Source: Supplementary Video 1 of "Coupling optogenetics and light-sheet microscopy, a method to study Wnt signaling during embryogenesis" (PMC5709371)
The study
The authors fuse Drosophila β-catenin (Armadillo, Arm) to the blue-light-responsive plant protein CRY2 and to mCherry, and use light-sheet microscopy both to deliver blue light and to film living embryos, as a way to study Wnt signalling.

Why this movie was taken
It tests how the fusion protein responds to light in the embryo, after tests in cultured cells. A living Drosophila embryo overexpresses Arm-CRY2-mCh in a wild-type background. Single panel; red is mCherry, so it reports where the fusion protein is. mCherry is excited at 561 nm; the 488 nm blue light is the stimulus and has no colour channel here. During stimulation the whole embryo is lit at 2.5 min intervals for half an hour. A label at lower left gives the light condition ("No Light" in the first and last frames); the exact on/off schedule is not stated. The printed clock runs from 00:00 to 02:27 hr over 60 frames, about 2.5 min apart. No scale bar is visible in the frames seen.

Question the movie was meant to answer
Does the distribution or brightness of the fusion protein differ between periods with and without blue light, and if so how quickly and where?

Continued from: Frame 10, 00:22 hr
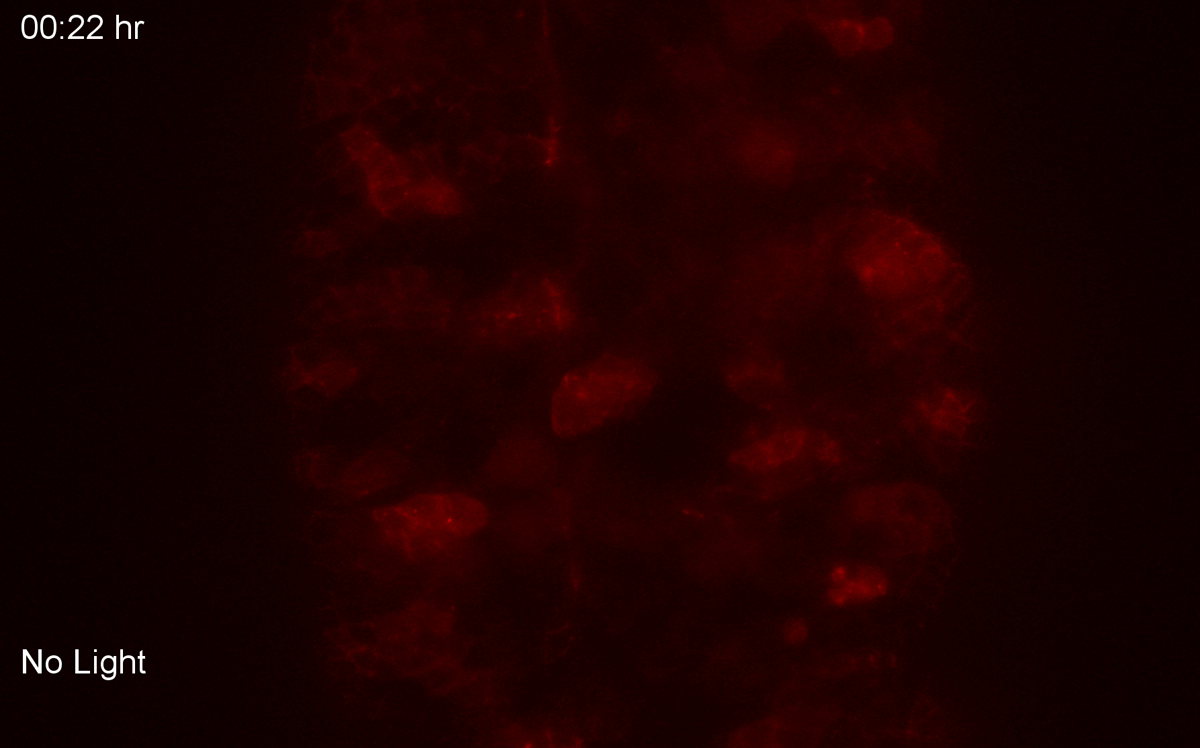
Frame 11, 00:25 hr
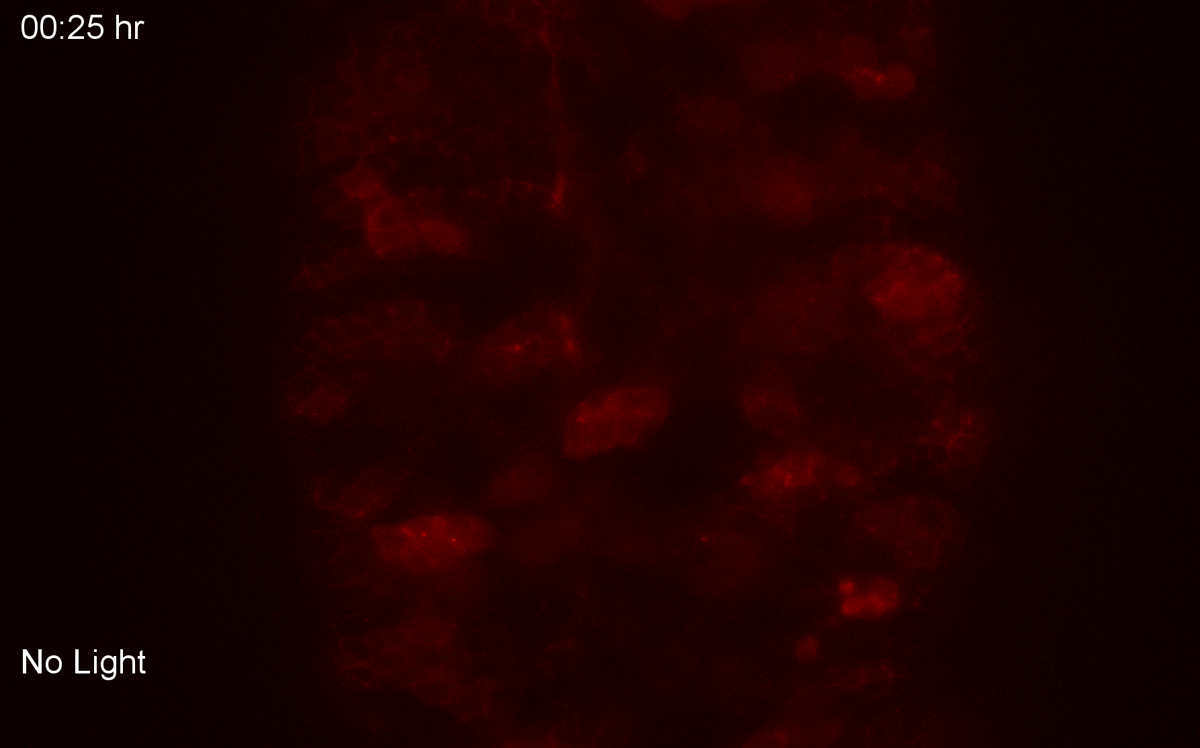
The embryo's tissue continues its graded compression in darkness. Groups and midline near the trailing end advance about 38 units, mid-trunk groups 20 to 27, and those near the leading end only 10 to 15. Both flanks keep similar pace lengthwise, but the midline structures and one flank shift sideways by about 5 to 10 units while the opposite flank hardly moves. That is either slight widening or rolling, so germ-band retraction remains a guess.

Armadillo still shows no shared redistribution. Beside the midline, the faint medial line now appears as separate spots and a neighbouring punctum sharpens, but the large trailing flank group loses cell outlines and the compact bar becomes more even. The flank group nearer the leading end keeps two puncta while moving, so some spots are carried with their cells in the dark. They could be junctional spots, vesicles or overexpression aggregates, and only an increase beyond this background would suggest light-induced CRY2 clustering.

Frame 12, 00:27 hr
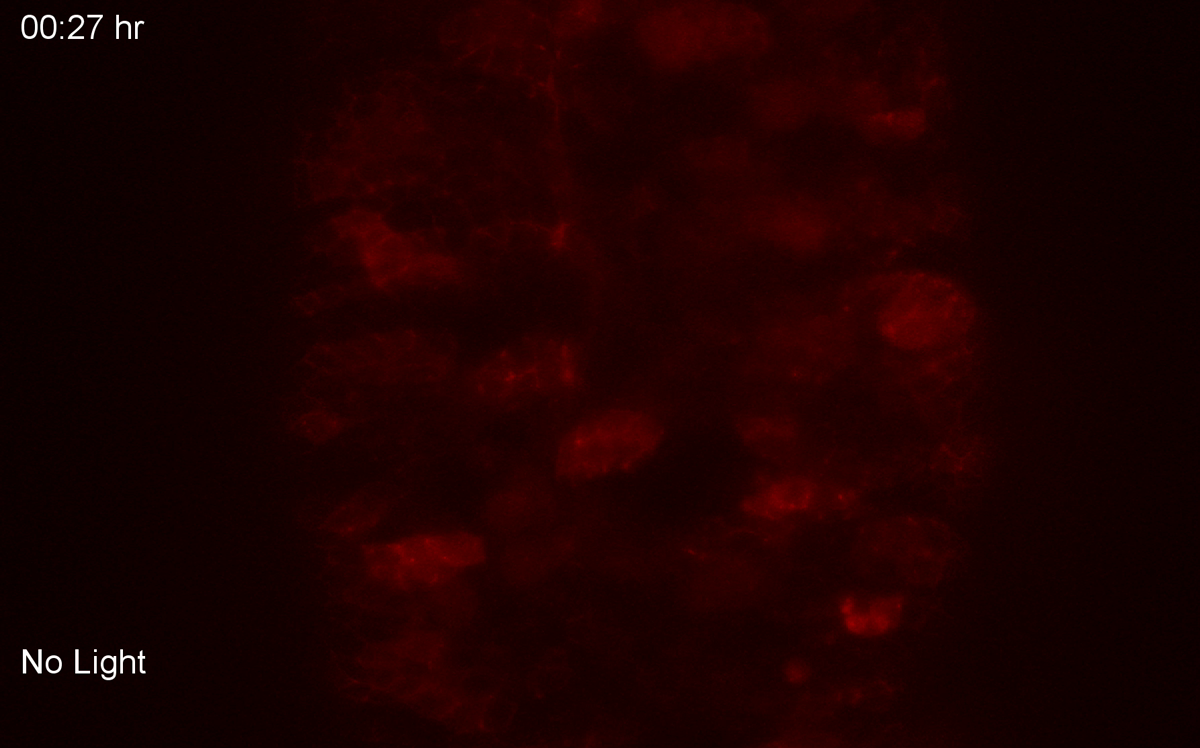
The embryo's tissue keeps compressing along its long axis in darkness, by about 5% in this interval, with cell groups and the midline near the trailing end advancing more than twice as far as those near the leading end. The two flanks also separate, with groups on opposite sides each shifting outward, so the tissue widens by about 2%. Simple rolling would carry both the same way across the visible surface, and similar widening has accompanied the shortening in every dark interval, so this is real change of tissue shape and strengthens the case for germ-band retraction.

Armadillo shows no shared redistribution now. The large flank group becomes rounder with a more distinct rim, and the flank group ahead of it shows a brighter border around a dimmer centre, perhaps cell edges coming into focus. The leading flank group loses the two puncta I followed at 00:25, so their persistence was brief. A few faint puncta appear near the large group, but losses elsewhere balance them and argue against coordinated CRY2 clustering.

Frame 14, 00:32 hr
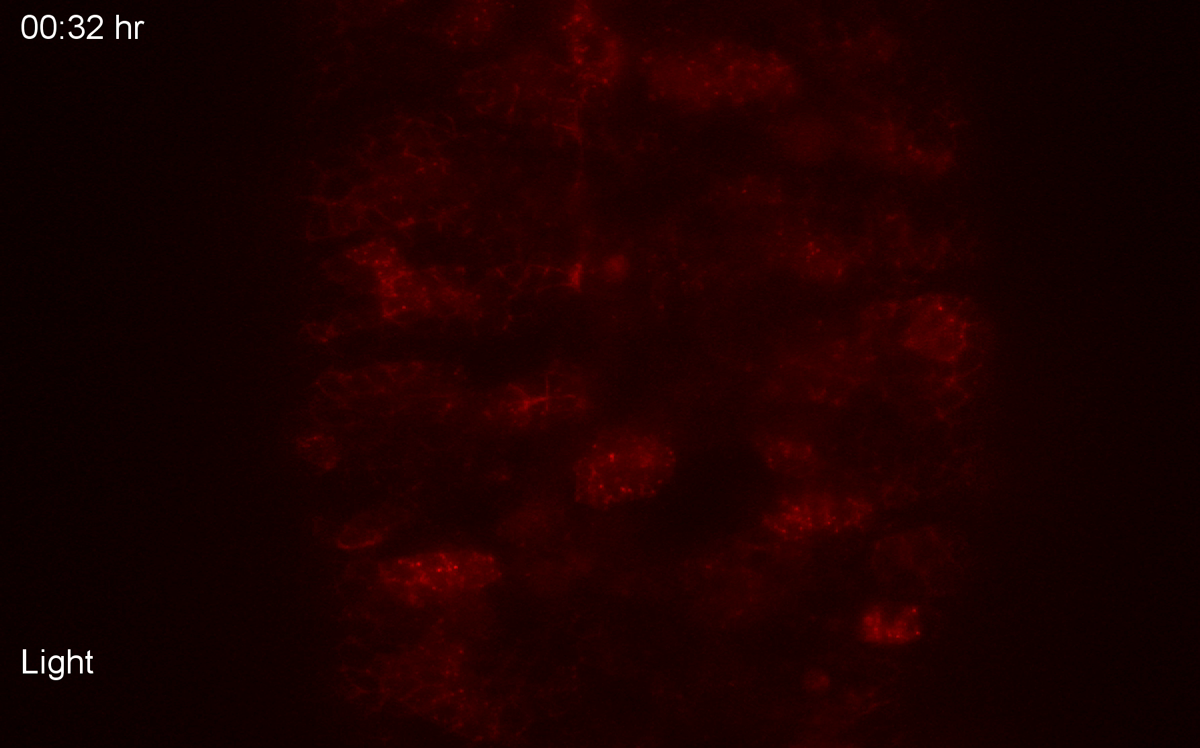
Blue light is now probably driving Armadillo to cluster through CRY2. The fusion is still largely diffuse when the Light label first appears at 00:30, but by 00:32 bright puncta stud the central patch, the flank groups on both sides and the trailing groups together, more than doubling in number. This is the coordinated gain missing throughout darkness: spot contrast rises in over four-fifths of the moving tissue and falls in almost none. Total signal in the same tissue changes by only about 1%, suggesting that existing fusion is being gathered; a few minutes also leaves little time for new synthesis. From other work, CRY2 oligomers hold many partners together, so each spot is probably a many-molecule assembly, though whether it is cytoplasmic or junctional is unclear.

The response is not identical everywhere: the group beside the midline shows sharper branched outlines, probably junctions, rather than more spots. Sharper focus may therefore contribute, so persistence and dark reversal remain key tests. I see no clear nuclear gain.

The tissue keeps compressing but more slowly. Its speed fell by about two-thirds between 00:27 and 00:30, before the puncta, so I would not credit it to clustering.

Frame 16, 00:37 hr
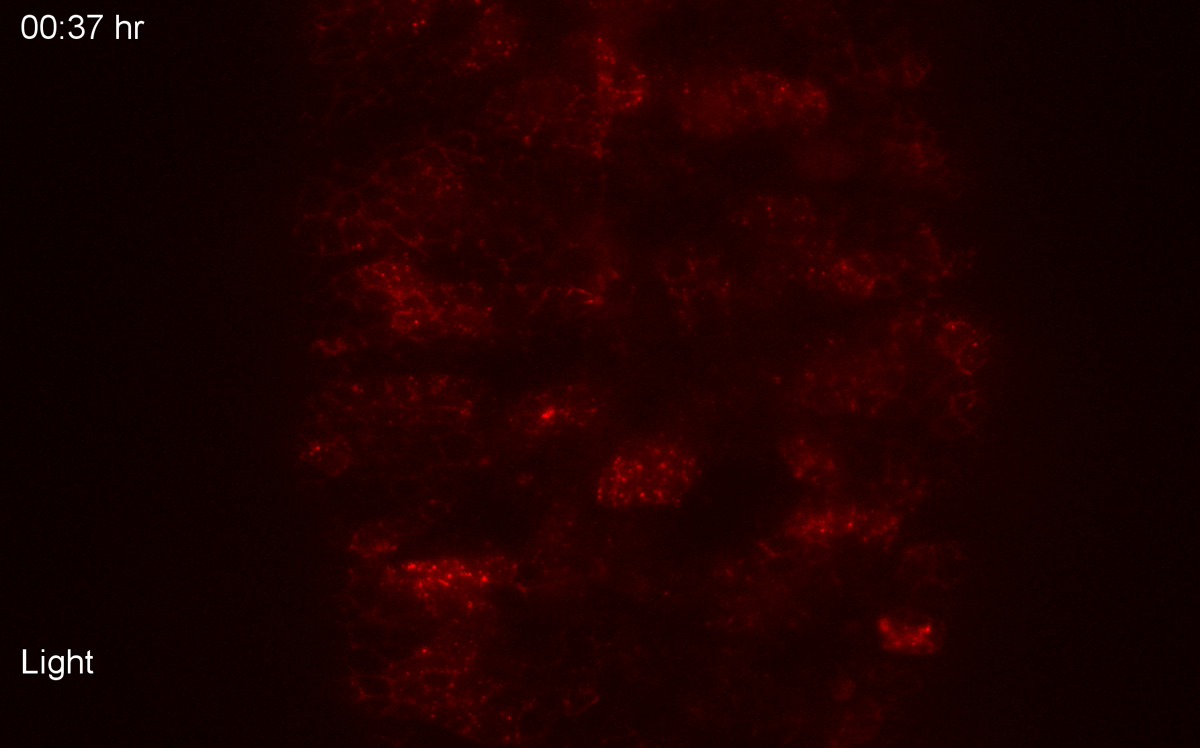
Armadillo clustering persists and strengthens under repeated blue light, far beyond the dark-phase baseline. Puncta rise by about 70% over the two intervals, and in the central patch they become more numerous and sharper. The haze between them barely changes in level, so assemblies stand out because they brighten, perhaps drawing on fusion from neighbouring cytoplasm and depth. Flank groups on both sides and the bar near the leading end also gain spots, so a focus change alone is now a weaker explanation. Beside the midline, the branched outlines shorten and give way to one bright focus with scattered puncta; junctional Armadillo may be gathering there, though a different optical section could do the same. Fine nets persist in the lateral groups, so clustering has not visibly emptied junctions. I see no clear nuclear gain.

The tissue still compresses, slowly: trailing groups advance several times farther than leading ones. All groups now drift toward the same flank, but those already on that flank go farthest, so widening of about 3% continues on top of any rolling.

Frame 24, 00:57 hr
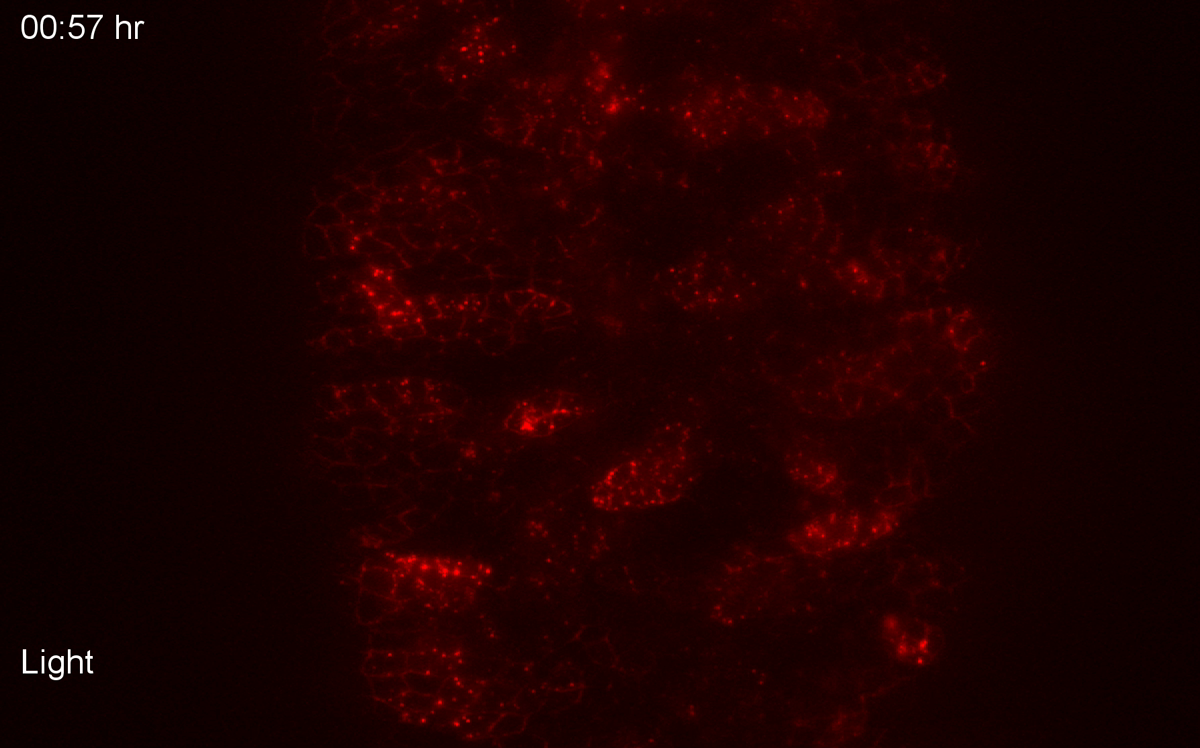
Armadillo clusters are maturing under continued blue light. Individual puncta brighten through about 00:47 and then hold, while their number keeps rising more slowly, to nearly half again as many as at 00:37. In the flank groups and the bar near the leading end they stand out as bright spots, some merging into larger blobs, against darker surroundings, as expected if CRY2 assemblies fuse or keep drawing in diffuse fusion. Total Armadillo could also be rising if clustering shields it from degradation, but the mean tissue signal grows by only a few per cent, so concentration explains most of the brightening.

Fine polygonal outlines also sharpen in the lateral groups, with many puncta lying on or beside them. Armadillo may therefore be clustering at junctions or accumulating there, although steadier focus contributes. Beside the midline, branched outlines reappear by 00:40 around the bright focus, so the loss I noted at 00:37 was probably a changed optical section. I see no clear nuclear gain.

Lengthwise compression has nearly stopped, continuing a slowdown that began before the clusters. The central patch still deforms, stretching obliquely with one tapered end, so local cell rearrangement or bending continues.

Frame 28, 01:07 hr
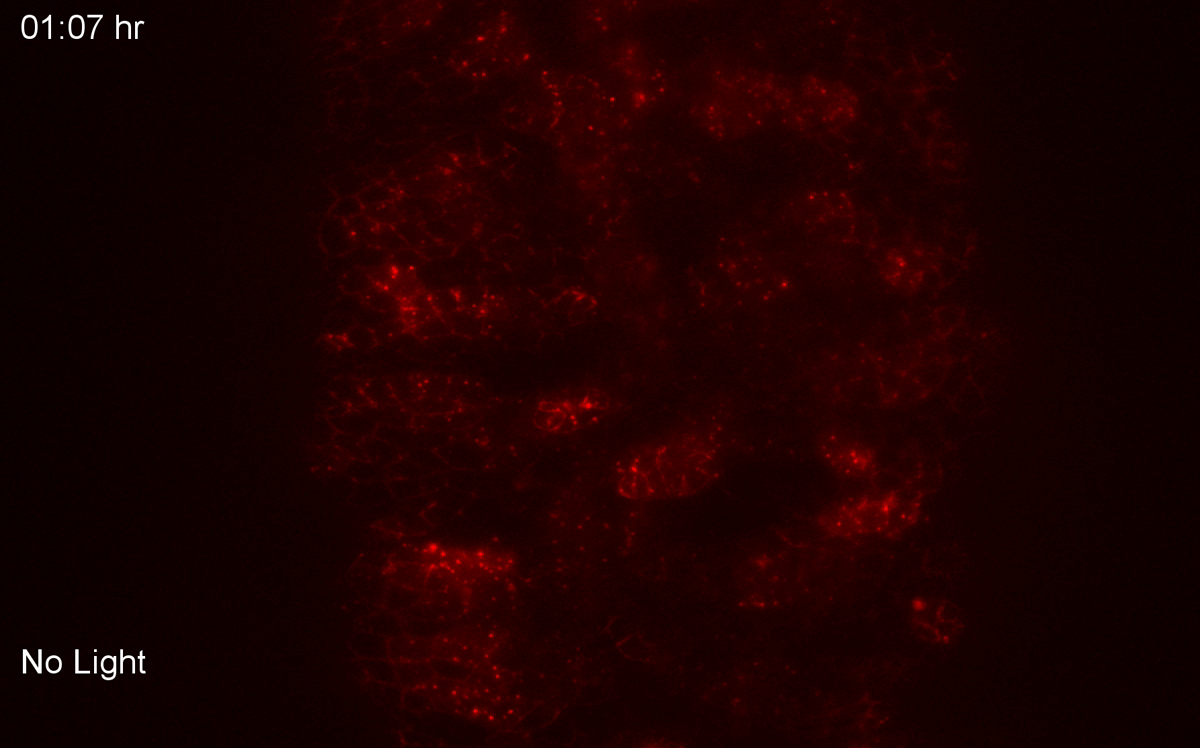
Armadillo clusters are beginning to come apart now that blue light has stopped, the first sign that the light response reverses. In the central patch, puncta stay bright when the No Light label appears at 01:00, then thin and fade from 01:02; by 01:07 it holds more even haze, fine lines and a few spots at one end. Across the tissue about a fifth of the puncta are gone by 01:07. Minutes-long loss fits CRY2 returning to its dark state and assemblies releasing Armadillo. The haze argues against degradation alone, though degradation or bleaching may contribute to the dimming.

Reversal is uneven. Several flank groups also soften, but bright spots persist in the groups nearest the leading end on one flank, which may hold larger clusters that dissolve slowly or aggregates that predate the light. The fine lines, probably junctions, suggest a junctional pool persists or refills. I see no clear nuclear gain.

Cell groups shift toward the same flank, those in the middle farther than those on the far flank, while the embryo's outline barely moves, so rolling continues, and focal changes could account for some of the local losses.

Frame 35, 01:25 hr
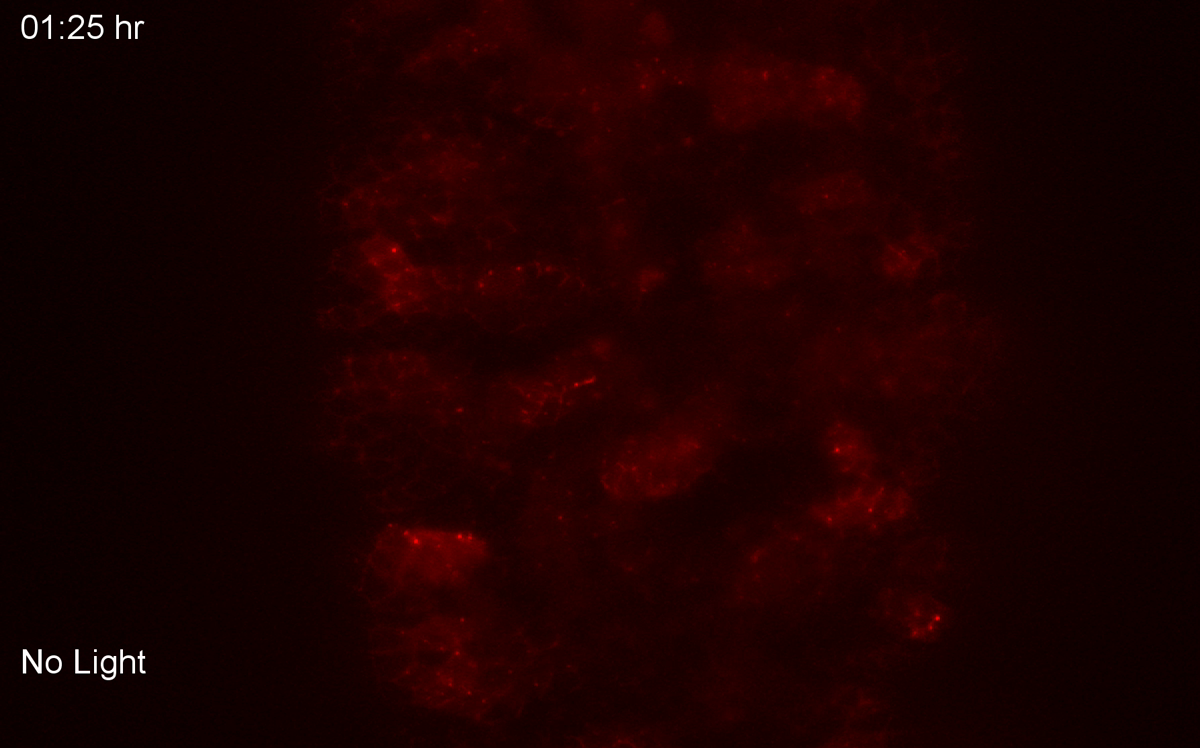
Armadillo clusters have now largely dissolved across the embryo: about half of the light-induced puncta are gone within some 14 minutes of darkness and more than four-fifths by 25 minutes. The central patch loses most of its remaining puncta by about 01:15 and turns into even haze. The brighter flank group near the leading end clears more slowly, its interior spots giving way to diffuse signal by about 01:20. Puncta fade on both flanks while haze remains and total signal falls only slightly, which fits CRY2 reverting and releasing Armadillo better than bleaching or degradation alone. In other cells, small CRY2 aggregates dissociate within about 10 minutes while large ones can persist far longer [PMC5601944], so uneven clearing is expected.

Most of the spots I thought might be pre-existing aggregates at 01:07 also dissolve, so they were mainly slow-clearing clusters. A few persist along that flank group's border facing the mid-trunk, perhaps at junctions. Beside the midline, branched outlines survive and one edge forms a continuous line, consistent with a junctional pool that does not need light. Nuclear entry remains unresolved, and tissue motion is now slight.

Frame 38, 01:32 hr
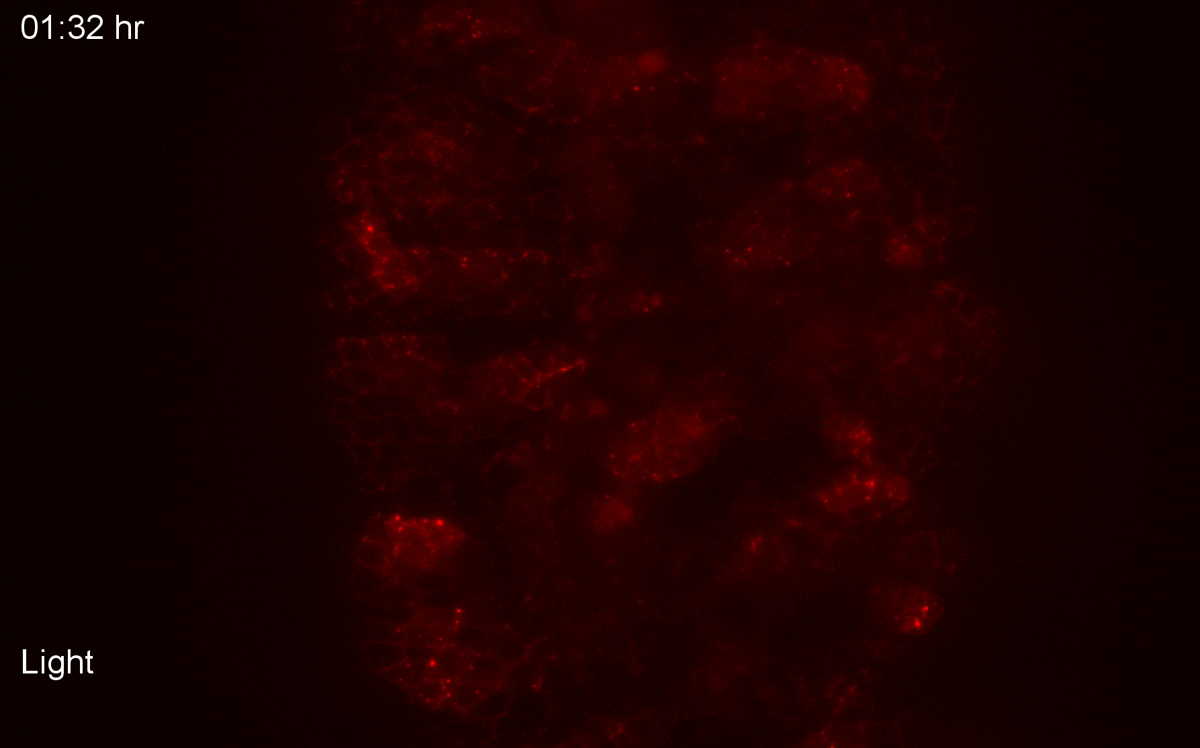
Armadillo is clustering again under a second bout of blue light, so its CRY2 tag has reset in darkness and can be switched on anew. The fusion is still mostly diffuse when the Light label returns at 01:30, but by 01:32 puncta dot the central patch and both flanks, with contrast rising in nearly nine-tenths of the tissue, the same one-interval delay as at 00:30. This rapid return argues that much of the Armadillo released in darkness survived as a reusable pool, since new synthesis could hardly refill it in minutes.

The gain is still modest: the central patch keeps much of its haze and its new spots are small. Fine outlines in the lateral groups and the line beside the midline sharpen too, so better focus or junctional recruitment may contribute. The bright flank group near the leading end also showed several interior spots at 01:27 in darkness, so its clearing, which I described at 01:25, was less complete than I thought. Nuclear entry remains unresolved, and the tissue shifts only slightly.

